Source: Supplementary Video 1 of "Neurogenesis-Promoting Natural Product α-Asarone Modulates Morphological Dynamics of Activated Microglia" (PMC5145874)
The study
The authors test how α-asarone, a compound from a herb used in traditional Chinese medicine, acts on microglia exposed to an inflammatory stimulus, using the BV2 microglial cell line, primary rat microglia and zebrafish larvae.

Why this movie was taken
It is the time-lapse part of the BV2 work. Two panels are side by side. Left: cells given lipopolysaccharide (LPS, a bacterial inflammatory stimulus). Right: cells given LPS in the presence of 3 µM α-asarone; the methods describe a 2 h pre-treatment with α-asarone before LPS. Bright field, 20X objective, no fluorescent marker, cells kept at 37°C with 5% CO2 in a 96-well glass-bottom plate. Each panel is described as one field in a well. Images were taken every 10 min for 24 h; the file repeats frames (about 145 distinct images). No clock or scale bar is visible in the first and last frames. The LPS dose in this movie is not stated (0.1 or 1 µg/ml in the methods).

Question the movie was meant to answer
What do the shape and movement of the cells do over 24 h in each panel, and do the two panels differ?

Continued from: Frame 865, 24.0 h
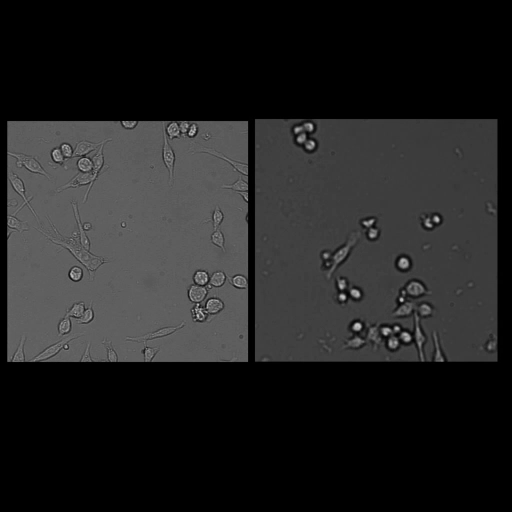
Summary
BV2 cells move and change shape by turning over actin and adhesions, and also round up to divide; death is another cause of rounding. At 0 h the LPS-only field already held polarised cells, whereas the α-asarone field was mostly compact. With LPS alone, cells travelled in and out of view and switched shape within single 10 min steps. Clear divisions began at 2.7 h, came in a burst at about 13.5–16 h and continued to 24.0 h. Many daughters re-spread within 1–2 h, though some stayed round for hours. Long, flat cells were common by 17.8 h and at the end.

With α-asarone, cells polarised by 6.5 h and divided throughout: at 2.5 and 5.2 h, four between 7.3 and 8.8 h, then at 10.8, 14.8–15.0, 16.8, 18.0, 18.5 and 23.0–23.3 h. Dividing cells often blebbed before the daughters became smooth. Some daughters flattened within 2 h, others after about 3 h, and the topmost pair stayed round for a whole cell cycle yet still divided. Three treated cells fragmented, from 1.0, 3.8 and 19.8 h, and probably died. Signalling, cytokines and adhesion proteins were not visible.

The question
The movie answers this partly. Cells in both fields protrude, migrate, round, divide and re-spread, but they differ in degree. After 1 h, the area covered by cells overlapped its earlier outline by about 56% with LPS alone and 70% with α-asarone, so the LPS-only field rearranged more. From 9 h on, single-cell-sized outlines were also less circular with LPS alone (median about 0.7 against 0.9, where 1 is a circle), though halos, focus and touching cells affect these values. Treated cells still made spindles, fans and lamellae, as the long migrating cell at 24.0 h shows. Division was common in both fields, so a block of proliferation does not explain the difference. Elsewhere, an anti-inflammatory peptide also made more LPS-treated BV2 cells small and round, but there LPS impaired migration (PMC8535941), so the greater movement here cannot simply be read as activation. The cause is unclear: the fields differed at 0 h, mitosis produces rounding, and there is one field each. Without LPS-free and α-asarone-only controls, neither LPS activation nor its reversal can be established.

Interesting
First, some treated cells stayed round through interphase: the topmost sisters, born at 2.5 h, divided at 14.8 and 16.8 h without ever spreading. Weak adhesion can therefore coexist with a running cell cycle. Post-mitotic re-spreading overlapped between fields (about 0.3–2.5 h with LPS alone and 0.3–4 h with α-asarone, with unspread pairs in both), so a drug delay is only a guess. Confidence is high for the round cycling cells and low for a drug effect. Following many divisions with a histone reporter and paxillin or LifeAct, with and without LPS and drug, would test it.

Second, sisters kept similar cycle lengths: 11.8 and 13.0 h in one LPS-only pair, 12.3 and 14.3 h and 15.7 and 16.0 h in two treated pairs. Correlated cycles among relatives are known in other cells (PMC7018508), so density and shape may partly reflect cycle phase. Confidence is high for the timings and low for any difference between treatments. FUCCI lineage tracking would test it.

Third, a treated cell contacted the three-cornered remnant at 19.3 h and still carried it while migrating at 24.0 h, without visible uptake. Tethering may be separated from engulfment, or uptake may simply be slow. Confidence is high for joint movement and low for mechanism. Annexin V with pHrodo-labelled apoptotic cells, across all treatments, would test it.

